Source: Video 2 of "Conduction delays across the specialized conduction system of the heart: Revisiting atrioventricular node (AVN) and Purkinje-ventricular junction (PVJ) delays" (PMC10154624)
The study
The authors perfuse excised New Zealand white rabbit hearts, cut them open to expose the conduction system, and film electrical activity with a fast CMOS camera (100 × 100 pixels).

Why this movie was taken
It belongs to the recordings of Purkinje fibers and neighbouring ventricular muscle, probably at a papillary muscle on the right ventricular septum. Hearts carry the voltage-sensitive dye di-4 ANEPPS, and blebbistatin reduces movement. Red on black is probably the rate of change of the voltage signal (dF/dt), brighter where action potentials are rising, but the colour scale is not stated. Single panel. Purkinje recordings were generally made at 2,000 or 5,000 frames/s over about 4 × 4 mm; the exact rate, field and rhythm for this file are not given, and there is no clock or scale bar.

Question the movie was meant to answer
Where and when does electrical activity appear in this field, and how does it spread?

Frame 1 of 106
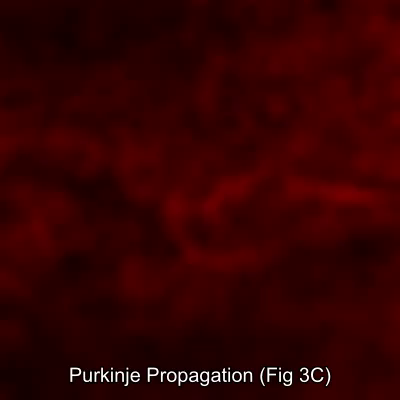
The field holds two coupled excitable tissues on the inner wall of an opened rabbit ventricle: thin Purkinje fibers and the working muscle beneath them, probably at a right septal papillary muscle. Normally, impulses from the bundle branches run quickly along Purkinje cells, whose abundant sodium channels and gap junctions favour fast conduction, and enter muscle at Purkinje–muscle junctions. There, a thin fiber must supply enough current to excite a much larger muscle mass, so a delay is usual. Di-4-ANEPPS in the membranes reports voltage, and the displayed signal is probably its rate of change, so cells should light up during the upstroke and fade once depolarized, even though their action potentials continue. Blebbistatin blocks myosin, leaving excitation largely free of contraction. The experiment can therefore ask whether fibers fire before muscle, and where activity passes between them.

At this moment no clear activation front crosses the tissue, and most of it gives only a weak, patchy signal, consistent with cells between upstrokes. A slightly stronger narrow strand and a curved, branching outline may trace Purkinje fibers. One frame cannot tell whether these fibers are beginning to depolarize or simply give more background, from dye loading or noise.

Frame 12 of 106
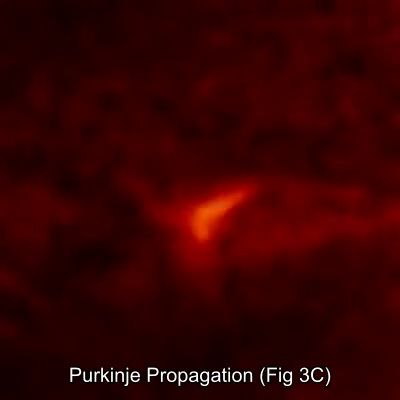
A small group of cells near the centre of the field has begun the first strong upstroke, probably as sodium channels open together and inward current drives their membranes rapidly positive. The signal rises steeply over the last few frames in a short, bent strip, while most of the surrounding tissue remains quiet.

The impulse probably reached the strip along a narrow strand from the right-hand side. Between about frames 5 and 9 this strand, running from the right edge almost to the strip, rises weakly and then levels off; it is half-way up near frame 7, about four frames before the strip. A thin Purkinje fiber over muscle that has not yet fired would give such a small early signal. The rise is too nearly simultaneous along the strand, and too close to noise at the edge, to measure its direction or speed, and light from a deeper fiber could look similar.

The strip's narrow shape and early firing fit Purkinje cells at a branch or bend, although muscle first excited at a junction could look similar. Fainter arms reach out from it in other directions, perhaps connected fibers.

The first frame's outline changed and partly faded before this upstroke, so it was not a reliable fixed map of the fibers.

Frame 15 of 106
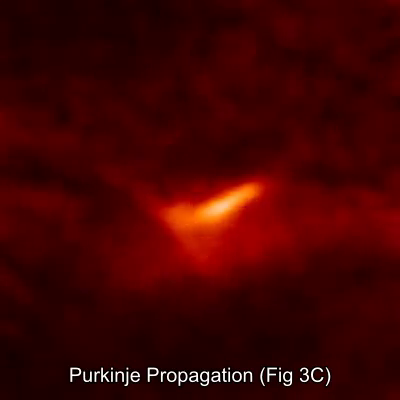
Excitation is strengthening in the central strip and recruiting tissue connected to it, probably as gap-junction current brings neighbouring cells to their sodium-channel threshold. The upstroke reaches its height first at the bend, around frames 13–14, and one or two frames later at the upper right tip, so excitation probably runs along the strip toward that tip. Activity also extends into the left-hand arm, while the lower arm broadens into a weaker triangular patch. The left arm's strengthening after the strip favours connected excitable tissue over blurred light alone, and the three-armed shape fits a Purkinje branch point.

A diffuse, weaker signal grows on both sides of the lower arm, while tissue just above the strip stays quiet. Light scattered from the strip should spread more evenly, so some of this probably comes from muscle or deeper fibers starting to depolarize. If it is muscle, current may already be crossing a Purkinje–muscle junction, but the strip has only just begun to level off, so no clear fiber-to-muscle delay can be read.

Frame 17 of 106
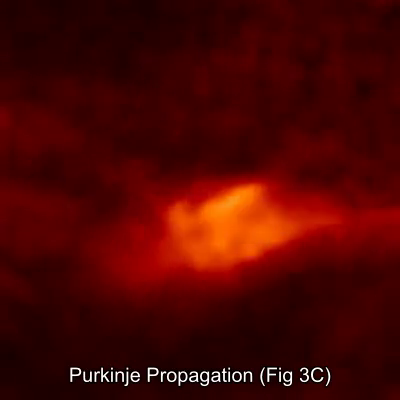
Excitation is passing from the early strip into a broader sheet of tissue on one side of it, probably papillary or septal muscle receiving current through a Purkinje–muscle junction. The strip's upstroke signal has passed its peak and is falling, as expected when sodium channels inactivate and its cells near full depolarization, while the tissue below and to its right rises to almost the same level. This narrow-first, broad-second order supports fiber-to-muscle transfer, although a flat sheet of Purkinje cells could also fire this way.

The right-hand part first rises as a patch partly separate from the strip, then merges with the rest. A second junction or a deeper path may therefore contribute. A tapering tongue now reaches farther right, while tissue above stays quiet, so spread is directional, perhaps set by coupling or tissue edges.

The lower "arm" noted earlier now looks more like part of this sheet than a separate fiber, weakening the three-branch reading.

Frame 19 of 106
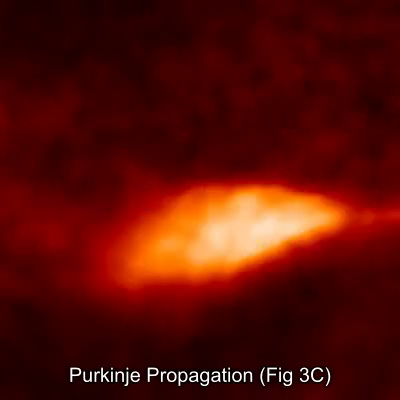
A larger mass of tissue is now in its upstroke together, most likely working muscle recruited after the early strip. Each site appears to be scaled to its own largest upstroke, so the sheet's strong signal means that its cells are near their steepest depolarization, not that it holds more membrane than the strip. Excitation extends both ways along one axis, filling the tapering tongue on the right and advancing to the lower left, where the edge is gradual.

The lower-right border hardly moves and stays sharp, so it is probably a tissue edge or poorly coupled boundary rather than a travelling front. The lengthwise spread fits muscle conducting faster along its fibers, perhaps in a papillary muscle, though a confined bundle would look similar.

The strip's own site has brightened again, and now exceeds its first peak, so my earlier reading that it was simply fading was incomplete. A larger second upstroke at the same place fits muscle firing beneath an already depolarized Purkinje fiber, but light scattered from neighbouring muscle could contribute.

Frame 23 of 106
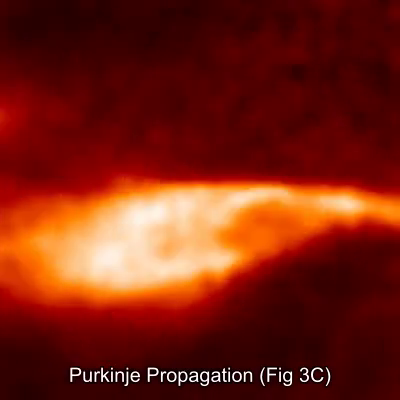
The muscle excited first is finishing its upstroke while the wave recruits cells farther along both ends of the tissue. Muscle beside the right end of the strip peaks at about frame 20, muscle at the strip's own site at about 22, and the active zone then shifts left until it reaches the field's left edge. This order fits sodium channels inactivating behind a moving front. At the strip, the second peak follows the first by about seven or eight frames, a plausible local Purkinje-to-muscle delay, though scattered light could add to it. Ventricular cells normally stay depolarized far longer than this, so the quick fading supports reading the display as dF/dt rather than voltage.

The leftward front is graded, and weak activity appears ahead of it before merging, perhaps from deeper muscle or a second Purkinje input. On the right, the strand that was faintly active before the strip strengthens out to the field edge, while the upper rim stays bright beside the fading patch. This second, larger rise is probably muscle under or beside the strand.

Tissue above and below right remains quiet, strengthening the case for structural or weakly coupled borders. A small glow at the upper left edge may be separate activity entering the field.

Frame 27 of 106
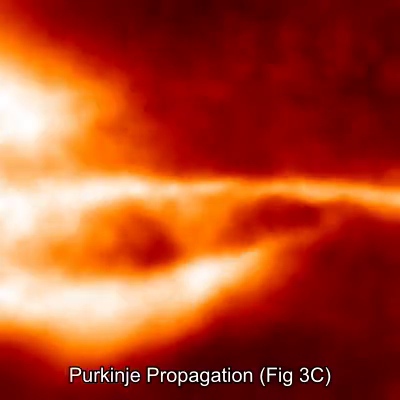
A second region of tissue is now firing beside the first, while the earliest muscle finishes its upstroke. The glow at the upper left edge grows into a strong, broad front moving inward. Quieter tissue separated it from the first wave until the gap filled over the last two frames, so the impulse probably arrived by another route: a second Purkinje–muscle junction, or a wave returning through deeper or out-of-view muscle.

In the first region, two fading patches deepen behind the outward-moving activity, with a brighter bridge between them at the early strip. The right patch peaked first and the left one a few frames later, so both fit one wave spreading leftward rather than two separate sources. Because muscle at the strip's right end fired before muscle under the strip, a junction there, along the early strand, is likely. The bridge may hold a signal because fiber and muscle layers fire at staggered times there.

The lower band advances into formerly quiet muscle, so I was wrong to read that whole border as fixed; conduction there may simply be slow. The upper rim barely moves and stays active, perhaps where cells fire late at a poorly coupled edge or along a fiber.

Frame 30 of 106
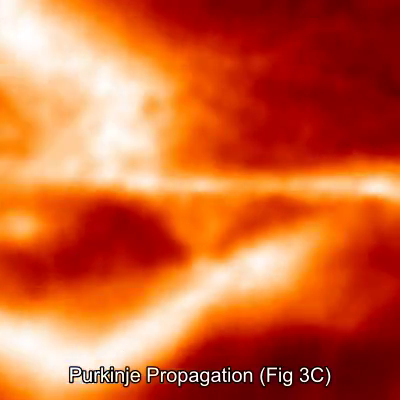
Excitation is now travelling through muscle on both sides of the first region, with cells finishing their upstroke behind each front. In the upper left, the front advances inward while the signal starts to weaken at the field edge, where these cells fired first. The lower band moves outward as its inner side fades, which marks a propagating wave. Its middle section barely moves while both ends advance, so coupling or fiber direction probably slows conduction there.

The upper front runs alongside the straight rim. Tissue above is therefore being recruited mainly from the left, supporting a poorly coupled edge, although slight thickening at the rim's right end may mean some current is crossing.

The left fading patch spreads, but the right one brightens again, so my reading that its cells were simply nearing full depolarization was incomplete. Late deeper muscle or scattered light could contribute; a change in display scale alone would not explain the opposite trends. Weak activity in the lower-right tissue may be early recruitment.

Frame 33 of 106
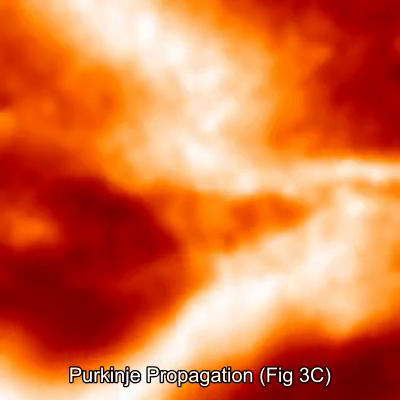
Two muscle regions keep being recruited in sequence, and cells behind both fronts are finishing their upstrokes. In the upper region, the front has crossed about a quarter of the field's width in three frames, and the left-edge muscle that fired first is fading. The left part of the straight rim fades as this front passes, so its late signal probably came largely from the upper wave. The rim's right half is still active and shifts slightly upward, weak support for current crossing there.

Below, the two left-hand fading areas have merged as the band moves outward and starts leaving the field. Its middle now advances too, so the slowing I described at frame 30 was only brief. The weakly active tissue at lower right has filled in broadly, confirming recruitment; it rises almost together, perhaps because deeper muscle arrives at about the same time. The corner beyond it stays quiet. The central bridge and right patch remain moderately active, probably late deeper layers or scattered light.

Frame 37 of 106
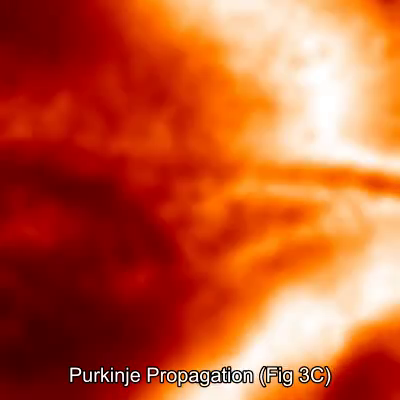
Both muscle waves are nearing the right side of the field, leaving most of the left half past its upstroke. The upper front moves just over a quarter of the field's width in four frames. If the field is 4 mm wide and each frame is one sample at 2,000 frames/s, that is roughly 0.6 m/s, plausible for ventricular muscle, but neither value is confirmed.

At the rim, a quiet line opens from the right edge and lengthens leftward, against the upper wave, while activity above it shifts upward and joins that wave's foot. Cells here were therefore probably excited from the first region, with current slowly crossing a weakly coupled edge, although a separate strand could look similar.

The lower-right tissue now fades from its inner side as activity enters the corner I called quiet, so a moving wave fits better than near-simultaneous firing. The bridge and right patch weaken into thin streaks, perhaps bundles or layers finishing at different times.

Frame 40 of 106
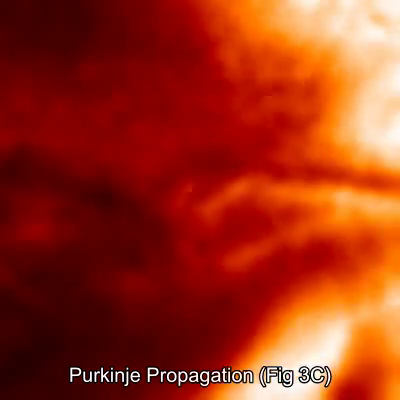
Most muscle in view has now completed its upstroke, and excitation is leaving through the right side. The upper wave's strongest activity shifts about a sixth of the field's width in three frames to reach the right edge, with fading muscle widening behind it. The uppermost part keeps a broader trailing signal, so upstrokes there are more staggered, perhaps across layers.

Below, the lower band fades from its inner side, and activity enters the corner from the upper right. A sharp border still separates strong from weak signal there. If each site is scaled to its own peak, the weak side holds cells that have not yet reached their main upstroke, so the band has arrived at a line it does not readily cross, perhaps a poorly coupled edge.

The quiet line stays fixed as the upper wave passes, strengthening the case for a structural boundary. Beneath it, thin strands outlast their surroundings and fade first at their left ends. Their late upstroke moves rightward and is probably muscle in separate bundles or layers. Some of these strands lie where the first weak activity ran, so a fiber and later-firing muscle probably overlap there; one site can show both.

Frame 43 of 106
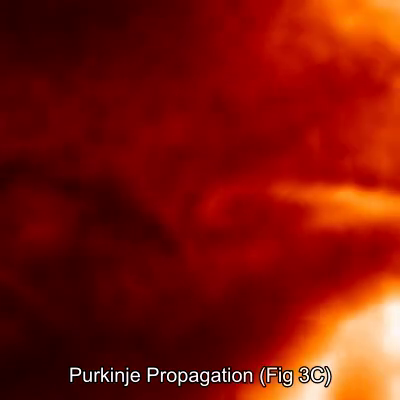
Most muscle in view has now fired, and the last strong recruitment is in the lower-right corner. Signal there rises over three frames, most strongly at the right edge, while the lower band fades on its inner side. The corner is therefore being excited mainly from the right, several frames after the band reached its inner border. This delay fits poor coupling across that border, or a longer path through muscle out of view.

The upper wave has largely passed off the right side. Only its upper corner keeps a moderate trailing signal, consistent with layers there firing at staggered times.

Beneath the quiet line, the strands fade at their left ends, leaving a wedge at the right edge. Tissue between this wedge and the lower wave goes quiet, so it is now isolated. Its bright part barely moves and fades slowly, which fits staggered upstrokes in stacked bundles better than one fast Purkinje impulse, though scattered light from deeper muscle could contribute.

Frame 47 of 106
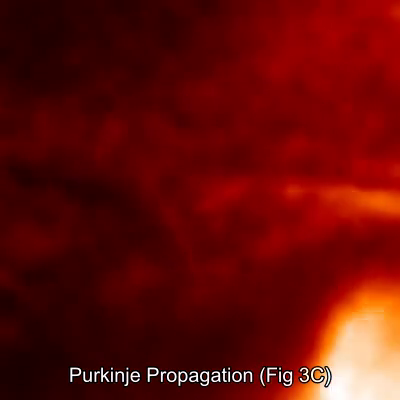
The lower-right corner is completing the last large recruitment in view, as excitation runs in from the right edge toward the inner border. The upstroke peaks near frame 44 at the right edge and near 46–47 beside that border and at the bottom, so this wave heads back toward the outgoing lower band. A weaker pocket between the two fills within about two frames.

The two waves do not meet at the same moment, however. Muscle just across the border peaked some four to seven frames earlier, and peak time jumps sharply there instead of converging. The corner's wave therefore probably ends at a poorly coupled edge, against muscle that has already fired and is refractory, rather than by a simple head-on collision. Sites on the border show both an early and a late upstroke, as overlapping layers or scattered light would give.

The upper wave's trailing signal fades to a low, diffuse level, so staggered upstrokes there are nearly complete. The isolated wedge narrows from its left end and lower side into a thin streak beneath the quiet line, consistent with its bundles finishing at different times.

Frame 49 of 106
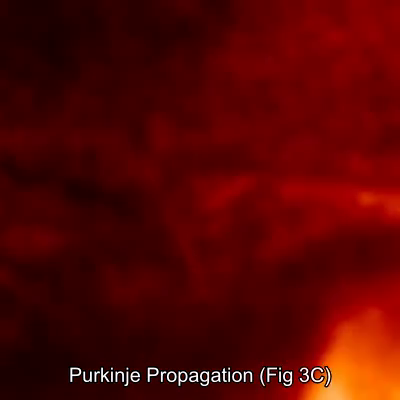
The last late-firing muscle is now completing its upstroke, with no new wave taking over. In the lower-right corner the signal drops steeply over two frames and retreats downward from its upper side, leaving the strongest remnant at the bottom edge. Its left border hardly moves while the signal inside dims. Fading nearly in place fits cells that fired within about three frames of one another, with sodium current then falling as channels inactivate. The steady left border also fits a structural edge, with refractory muscle beyond it, where this wave stops. Some excitation may instead be leaving through the bottom edge.

The streak beneath the quiet line keeps losing its left part, leaving a small spot near the right edge, consistent with its bundles finishing last there. Elsewhere the low signal declines slightly. Muscle behind the waves shows no second upstroke, as expected if it is still depolarized and refractory.

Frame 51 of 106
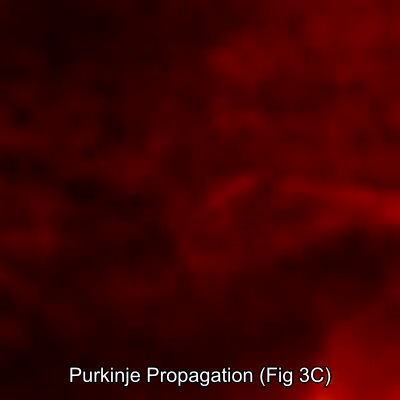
The activation sweep is ending: the last muscle in the lower-right corner finishes its upstroke, so nearly every cell in view has now fired. The corner's signal drops steeply in the first frame and more gently in the second, as expected when sodium channels inactivate and membrane voltage levels off. The left border still holds, and a small remnant lasts longest at the bottom edge. The wave may therefore have stopped at the border, left through the bottom edge, or both.

The bright spot beneath the quiet line also disappears, leaving a weak streak, so the late bundles there have nearly finished.

This dark state probably differs from the one before activation. If the display is dF/dt, resting and plateau cells both look quiet; here the cells are probably on the plateau, with calcium and potassium currents near balance. From the strip's first upstroke, the sequence took about 40 frames, or 20 ms if sampled at 2,000 frames/s, which is unconfirmed.

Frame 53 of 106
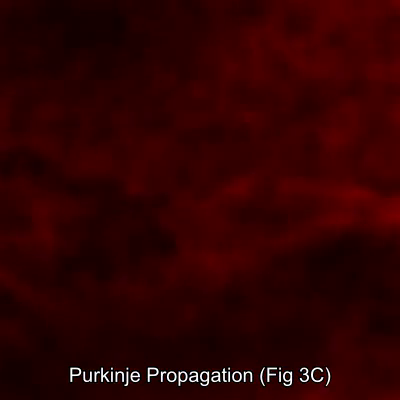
The last-activated muscle has now reached the end of its upstroke, and the tissue settles into a shared, electrically quiet phase. The lower-right corner loses most of its remaining signal in the first frame and is close to the surrounding level by the second, with only a trace at the bottom edge. It dims in place and nothing re-emerges beside it, so stopping at the border and exit through the bottom edge still cannot be separated.

The upper right stays slightly stronger than the upper left while both decline. This follows the order in which the upper wave crossed them, so the later cells are probably still creeping toward plateau voltage after their fast sodium current has inactivated; uneven dye or temporal smoothing could add to it.

The weak streak beneath the quiet line now outlasts the corner, narrowly making it the strongest signal in view. Its slow decline fits bundles finishing gradually, but persistent background is becoming a serious alternative.

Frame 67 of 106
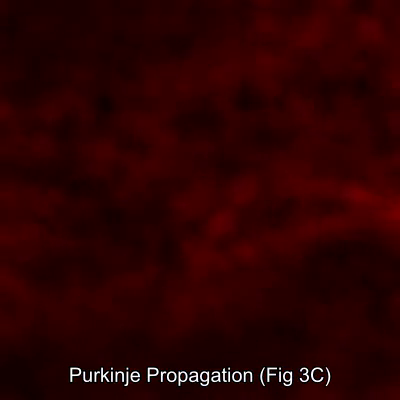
The muscle stays electrically quiet, with no new activation wave or second upstroke. The residual signal in the upper right falls to the surrounding level within the first few frames, as expected if the latest cells of the upper wave reach a steady voltage, and the trace in the lower-right corner goes too. After that, only patches that flicker from frame to frame remain. These 14 frames would last 7 ms at 2,000 frames/s, which is unconfirmed. Rabbit ventricular action potentials usually last well over 100 ms, so the cells are probably still on the plateau and refractory. Slow repolarization would be hard to see on a dF/dt display anyway.

The streak beneath the quiet line fluctuates but is still there at the right edge, long after the muscle around it finished. My frame 53 reading of bundles finishing gradually is therefore weakened: most of what remains is probably background, perhaps noise from brightly dyed tissue or slight residual motion.

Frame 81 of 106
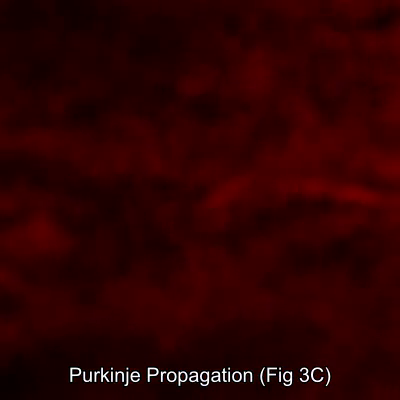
The muscle stays quiet, with no new front and no second upstroke, so the cells are probably still on the plateau and refractory. If sampling is at 2,000 frames/s, only about 35 ms have passed since the first upstroke, well short of a usual rabbit ventricular action potential.

The streak beneath the quiet line persists, changing in width and strength without travelling along its length, and it is now a thin line with a darker band just under it. The strip's first upstroke earlier rose and fell within about ten frames, so a signal lasting this long is unlikely to be a Purkinje impulse. A paired bright and dark edge fits slight tissue movement better. Calcium entering during the plateau would normally trigger contraction about now, and blebbistatin may not block it completely, although noise along a brightly dyed border remains possible. A faint patch near the left edge strengthens slightly over the last frames but stays in place and recruits no neighbours, so it is weak evidence of renewed excitation.

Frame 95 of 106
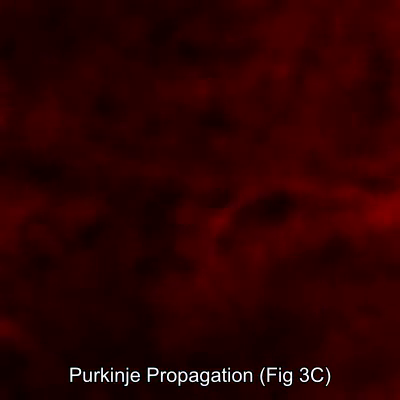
The muscle still shows no new wave or second upstroke, so its cells are probably still on the plateau and refractory. At an unconfirmed 2,000 frames/s, about 42 ms have passed since the first upstroke.

The change that remains is confined to the border region beneath the quiet line. The streak strengthens until about frame 86, then weakens and joins a faint arch around a deepening dark pocket, while a patch beside it at the right edge brightens in the last few frames. Neighbouring bright and dark areas changing together over many frames fit slight movement of a dyed edge, probably residual contraction that blebbistatin did not block, better than a Purkinje impulse, which should pass quickly along a fiber. The right-edge patch recruits no neighbours so far, but late local activity there cannot be excluded.

The left-edge patch noted at frame 81 fades without spreading, so it was probably background fluctuation rather than renewed excitation.

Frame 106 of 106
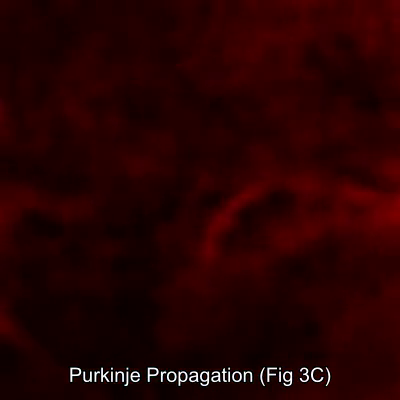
The recording ends with the muscle still electrically quiet: no front or second upstroke crosses the field. The cells are probably still on the plateau, about 47 ms after the strip's first upstroke at the unconfirmed 2,000 frames/s, so repolarization is not captured.

The border beneath the quiet line keeps changing. Its curved left limb sharpens around the dark pocket, while its link to the right-hand streak weakens and then partly returns. No impulse runs along it, and the right-edge patch still recruits no neighbours, making late local firing there less likely. Slow residual contraction shifting a dyed tissue edge remains the best explanation. The arch may mark a fold, bundle or fiber, but this signal cannot identify it as Purkinje tissue.

Overall, the movie shows a weak strand from the right edge active first, then a narrow central strip, then a broad sheet with a second, larger upstroke at the strip's own site. A separate upper-left entry and late activation at lower right follow. That order supports Purkinje-to-muscle transfer without proving the identity of the strand and strip or the origin of the second wave.

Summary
Purkinje fibers carry impulses quickly to ventricular muscle and excite it through gap junctions at Purkinje–muscle junctions. If the display is dF/dt, it marks each cell's sodium-driven upstroke, then darkens during the plateau. Each site appears scaled to its own largest upstroke, so timing can be compared between places but brightness cannot.

A narrow strand from the right edge rises weakly at frames 5–9, then a central strip, probably Purkinje tissue, fires and peaks at 14–15. By frames 17–20 a broad sheet, probably muscle, rises beside it, and the strip's own site peaks again at 22. A second wave, entering at upper left, is strong by frame 27, crosses the upper muscle and reaches the right edge by frame 40. A band from the first region meanwhile moves outward below. The lower-right corner fires last, peaking at 44–47, and is nearly quiet by 53.

No second upstroke of the muscle follows through frame 106, so the cells are probably on the plateau. Activation took about 40 frames: 20 ms at 2,000 frames/s or 8 ms at 5,000, both unconfirmed. Repolarization is not captured.

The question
Partly answered. Activity first appears weakly in the right-hand strand (5–9), then in a narrow central strip (8–15), running from its bend to its tip, then in a sheet whose earliest muscle lies at the strip's right end (about 20). It spreads lengthwise to the left edge (20–27) and outward through the lower band (27–37). A second front appears at the upper left edge (23–27) and sweeps rightward (27–40). The lower-right corner fires last, from the right edge inward (44–47).

The order supports Purkinje-to-muscle transfer. The strand fires before the strip, so the impulse probably came along it, but its direction and speed are not resolved and the fiber is not identified anatomically. How the two waves are linked is not shown. The upper wave crosses the field at roughly 0.6 m/s if the field is 4 mm and sampling 2,000 frames/s; 5,000 would give about 1.5 m/s, fast for muscle, so the lower rate is more likely but unconfirmed.

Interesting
1. The strip's site has two upstrokes, at frames 14–15 and 22. A Purkinje upstroke followed by one in the muscle beneath would give a junction delay of seven or eight frames, about 4 ms at 2,000 frames/s. A rabbit model uses 5–8 ms for fiber-to-muscle transfer (PMC12089142). Fibers in another movie of this study also show a weak early and strong late upstroke; scattered light is the alternative. Confidence: moderate. Test: microelectrodes in both layers, and contactin-2 staining for Purkinje cells.

2. A quiet line stays fixed as the upper wave passes (37–40), and the tissue on its two sides fires at different times, by about eight frames at the right edge. Sparse gap junctions, collagen or a cleft could uncouple them. Confidence: moderate for a boundary, low for its cause. Test: connexin-43 and collagen staining, and pacing from each side.

3. The lower-right corner fires toward a border that the lower band reached four to seven frames before. Peak time jumps there instead of converging, so a poorly coupled edge backed by refractory muscle fits better than two waves colliding. Overlapping layers could exaggerate the jump, and exit through the bottom edge is possible. Confidence: low to moderate. Test: a wider field, and pacing that changes the waves' relative timing; a collision site should shift, a structural edge should not.

